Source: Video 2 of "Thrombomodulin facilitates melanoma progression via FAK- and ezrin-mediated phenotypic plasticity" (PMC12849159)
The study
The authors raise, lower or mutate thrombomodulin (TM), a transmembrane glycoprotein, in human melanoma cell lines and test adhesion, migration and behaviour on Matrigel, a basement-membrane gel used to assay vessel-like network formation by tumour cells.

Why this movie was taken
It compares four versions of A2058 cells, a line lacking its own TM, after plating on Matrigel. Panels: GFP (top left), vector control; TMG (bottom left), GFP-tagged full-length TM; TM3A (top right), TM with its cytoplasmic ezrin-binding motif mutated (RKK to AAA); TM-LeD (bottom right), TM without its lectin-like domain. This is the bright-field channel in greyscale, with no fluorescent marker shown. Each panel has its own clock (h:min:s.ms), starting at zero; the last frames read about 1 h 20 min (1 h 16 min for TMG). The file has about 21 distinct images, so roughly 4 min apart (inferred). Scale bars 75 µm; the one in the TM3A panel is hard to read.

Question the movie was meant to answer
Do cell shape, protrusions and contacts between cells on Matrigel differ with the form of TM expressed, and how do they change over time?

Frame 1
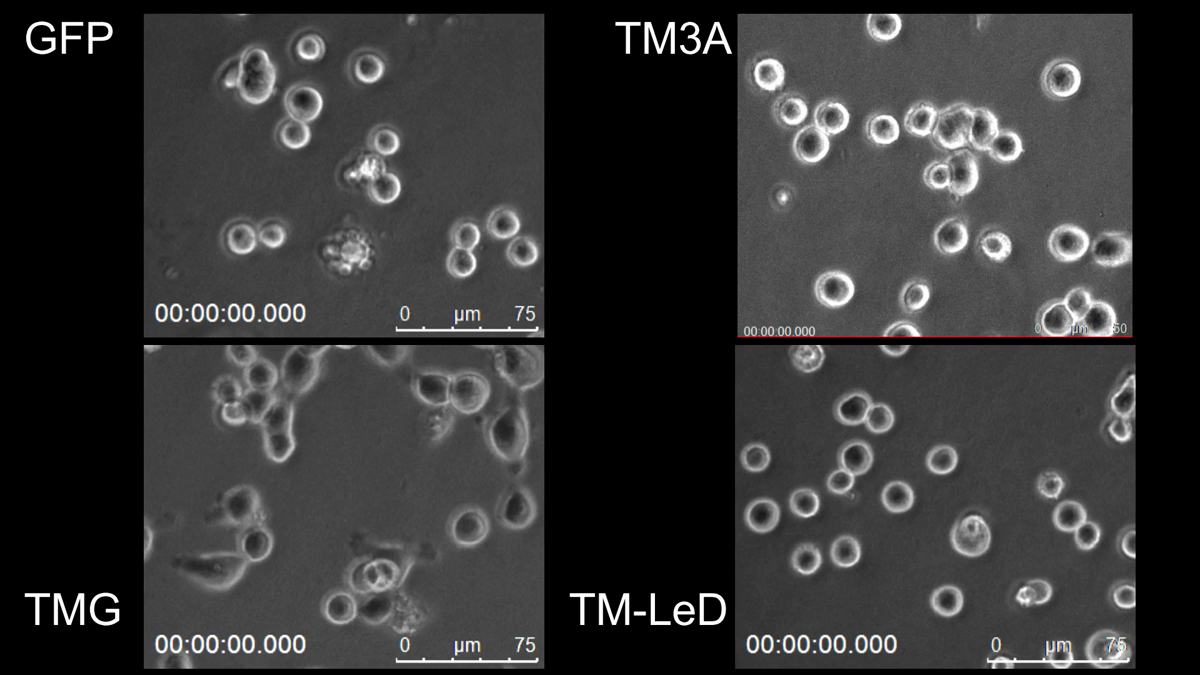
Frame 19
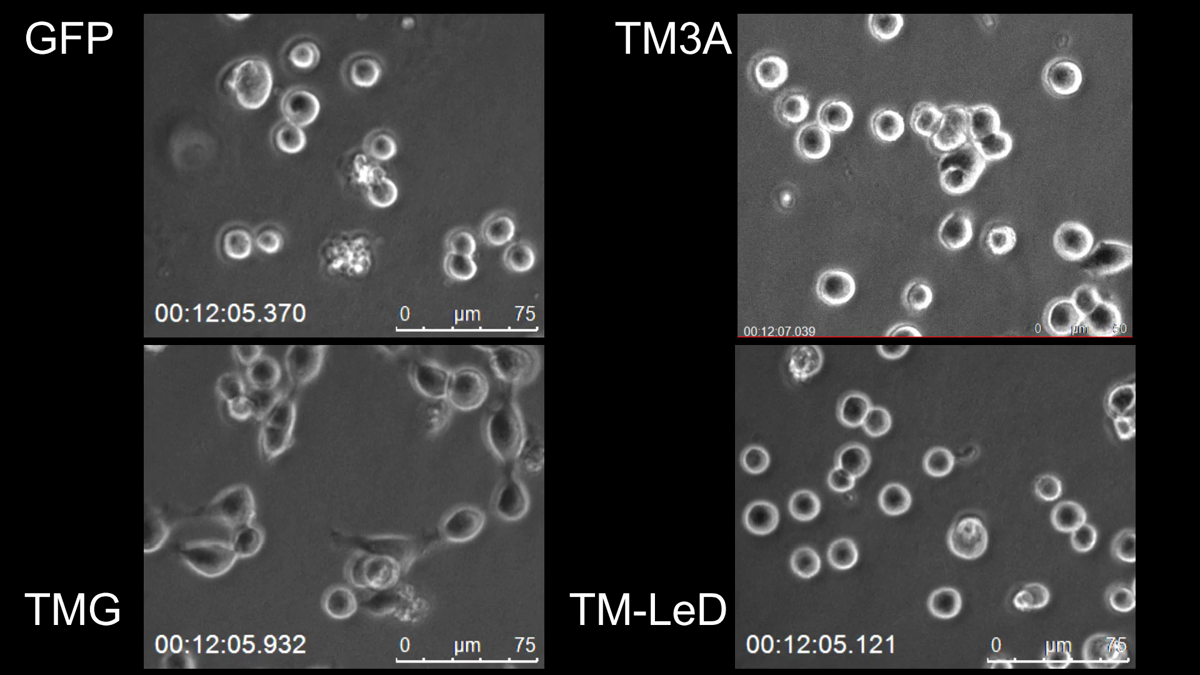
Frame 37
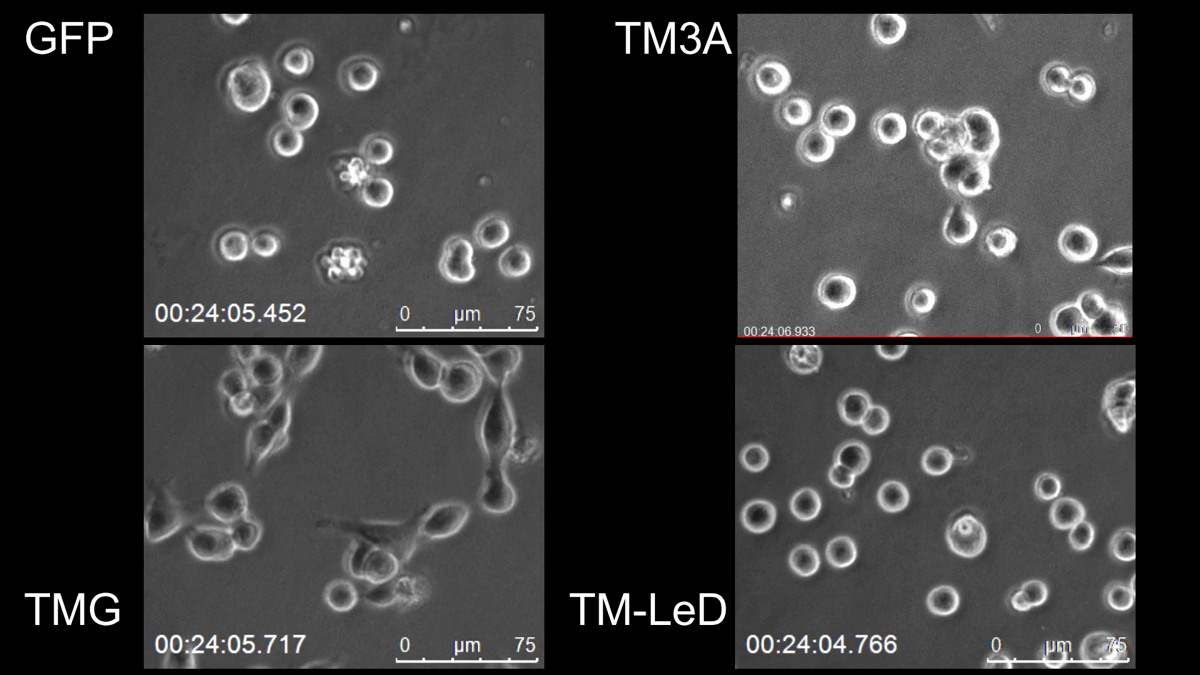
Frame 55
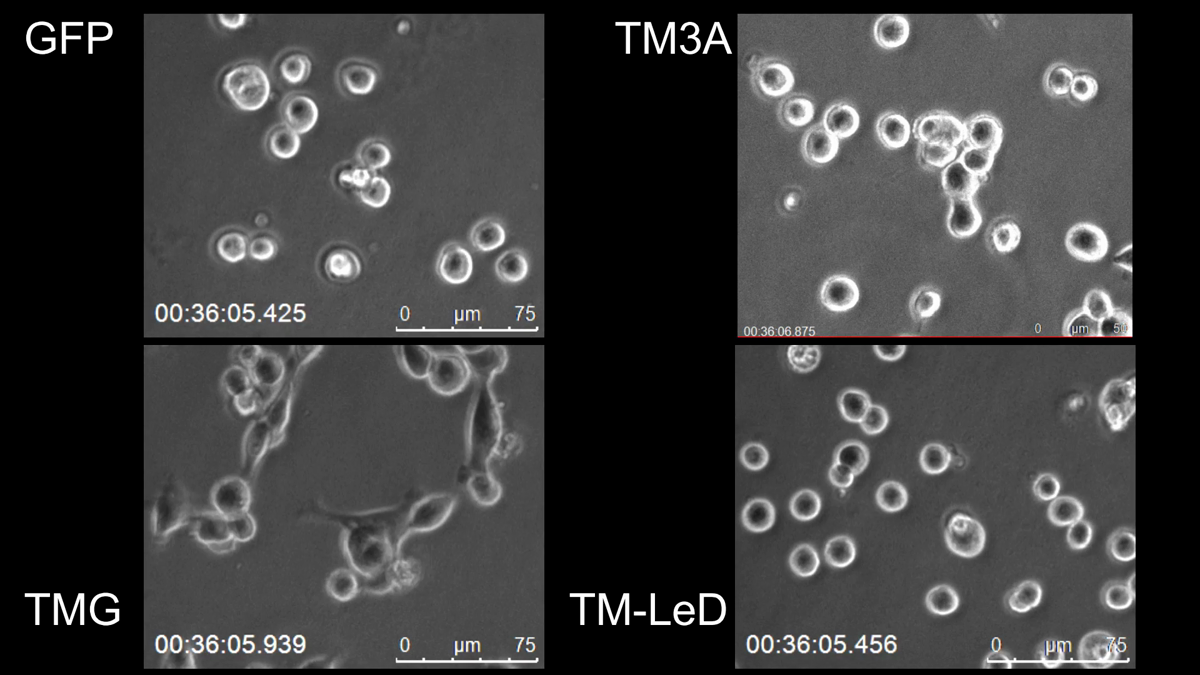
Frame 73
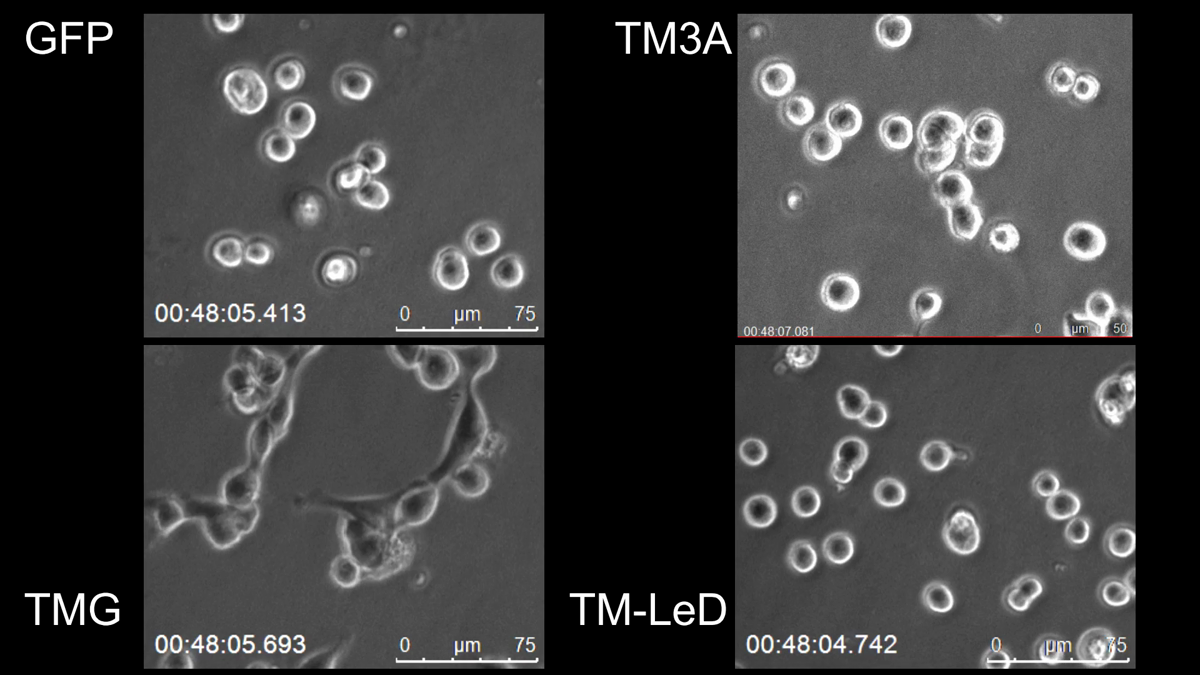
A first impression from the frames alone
Cells without detectable thrombomodulin elongate when they share a field with TM-bearing cells. Seen, with the tag status from the notes: untagged TMG cells form a long spindle and a process aimed toward the central clump, although the second cell is not visibly touching it. Most untagged TM3A cells stay round. Inference: TM-bearing neighbours could act on others by pulling the gel into tense tracks, by direct pulling, or by a released TM ectodomain. Equally, the TMG field may be older, thinner in gel, or contain cells with tag below detection, since it is already flatter at clock zero. It matters because field-level differences cannot be assigned to each cell's TM.

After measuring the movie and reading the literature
Some untagged melanoma cells elongate beside thrombomodulin-bearing cells
In one field of melanoma cells given tagged thrombomodulin, 3 of 3 clearly untagged cells that could be followed stretched out, but 1 of about 5 untagged cells among mutant-thrombomodulin cells tapered too, so the film does not show that neighbours caused it.

Does a melanoma cell need its own thrombomodulin (TM) to elongate on Matrigel? The tests that would settle this (TM staining, mixed plating, a pure TM-null field) are not in these files, and the one comparison available is only partly favourable: 3 of 3 clear untagged cells elongate in the TMG field, but so does 1 of about 5 in TM3A.

Tag status comes from the paper's GFP film of the same fields, registered panel by panel. The three TMG cells show no displayed tag while neighbours read up to 194 of 255. The right-edge cell goes from an oval (aspect ratio 1.6) to a long spindle (4.7) in 48 min, with neighbours at both ends. The bottom cell, already tapered when it enters, extends about 22 um between 48 and 68 min and ends very close to the tagged clump by 76 min. The left-edge cell lengthens and joins a strand. Conversely the brightest isolated TMG cell stays round, and a dim one elongates and then looks rounder. The observation is confirmed, for one field.

In TM3A about five cells sit at background level. Two remain round and one rounded cell becomes a round pair, but another at the right edge tapers before leaving. Isolated tagged cells around it are round, so elongation there needs no TM-driven network. GFP and TM-LeD panels have no clearly untagged cells and cannot serve as controls.

Further limits: the TMG black level is clipped, so weak tag could be hidden, although a level of 5.5 is detected. The TMG field contains spread cells at clock zero, so age, gel or density may differ. Gel movement could not be measured.

Among mechanisms, all untested, contact or pulling fits the edge and left cells best. A released ectodomain fits worst: soluble lectin domain reduces spreading and network formation in this paper, though in MeWo cells.

Fig. 6F prints this field; the edge spindle is visible and non-green, but only the tagged process is marked. Protrusions are scored per field with no stated separation by tag. Help between melanoma subpopulations is known from co-invasion and conditioned-medium studies, and guided elongation of less invasive cells from aligned substrates. The conclusion is modest: TM's population effect is not refuted, but in this one field visible tag does not predict shape. Mixing labelled TM-null cells with TMG or TM3A cells at set ratios would decide whether neighbours matter.

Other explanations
1. Tag below detection, or untagged TM (about 25%). For: black level clipped in TMG; dim cells exist; spreading thins widefield signal. Against: a 5.5-level cell is still seen, and the edge cell reads 0.1 even when compact at frame 1.
2. Field age, gel, crowding, or baseline elongation of some A2058 cells (about 25%). For: the TMG field already has spread cells at clock zero; one TM3A untagged cell tapers; Fig. 6G plots non-zero protrusion activity for GFP controls. Against: isolated tagged cells in TM3A, LeD and GFP panels stay round for 76 min, while several TMG cells lengthen during the film.
3. Released TM ectodomain (under 5%). Against: soluble lectin domain reduced spreading and network formation in this paper, though in MeWo cells; TM3A should keep its ectodomain, and most of its untagged neighbours stay round.
4. Misregistration or timing error (under 2%): registered outlines fit throughout.

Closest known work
Nearest opened: PMC4542310 (passages): invasive melanoma cells carry poorly invasive ones along fibronectin/collagen tracks, and soluble factors change cell shape. Same: help between melanoma subpopulations. Differs: other lines, zebrafish and collagen, no TM. Left as new: only that 3 untagged cells in one A2058-TMG field elongate on Matrigel within about 76 min.
PMC12849159 (source, opened): same field; TM attributed at population level.
PMC5356543 (opened, passages): stable A2058 TM-GFP lines, more adhesion and FAK phosphorylation on fibronectin; no mixed-cell test in the passages read.
PMC11403849 (opened, passages): conditioned medium and vesicles from invasive melanoma cells raise parental invasion in Matrigel; slow, invasion rather than early shape.
PMC6155084 (opened, passages): less invasive melanoma cells elongate on aligned ridges; no neighbours tested.
PMC11118126 (opened, passages): smooth muscle cells communicate by traction through a Matrigel-collagen gel; no TM mosaic.
PMC6327038 (search abstract only): force-driven matrix reorganisation in endothelial network assembly.

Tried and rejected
Gel displacement by background texture correlation: uninformative. The blank TMG hole gave correlations of 0.04-0.23, other TMG patches gave shifts that did not add up over time, and blank GFP and LeD patches showed a mostly fixed pattern. Gel strain is neither seen nor excluded.
Repeated frames: images change every 6 frames; the TMG panel is a stale repeat at frame 121, so measurements stop at frame 115.
Scale: the TM3A bar reads 50, not 75, so only shape ratios are compared across panels.
Automatic tip finding failed at 72 and 76 min and was replaced by inspection at high contrast. Frame 115 edge-cell outline is partial and is not used for growth.

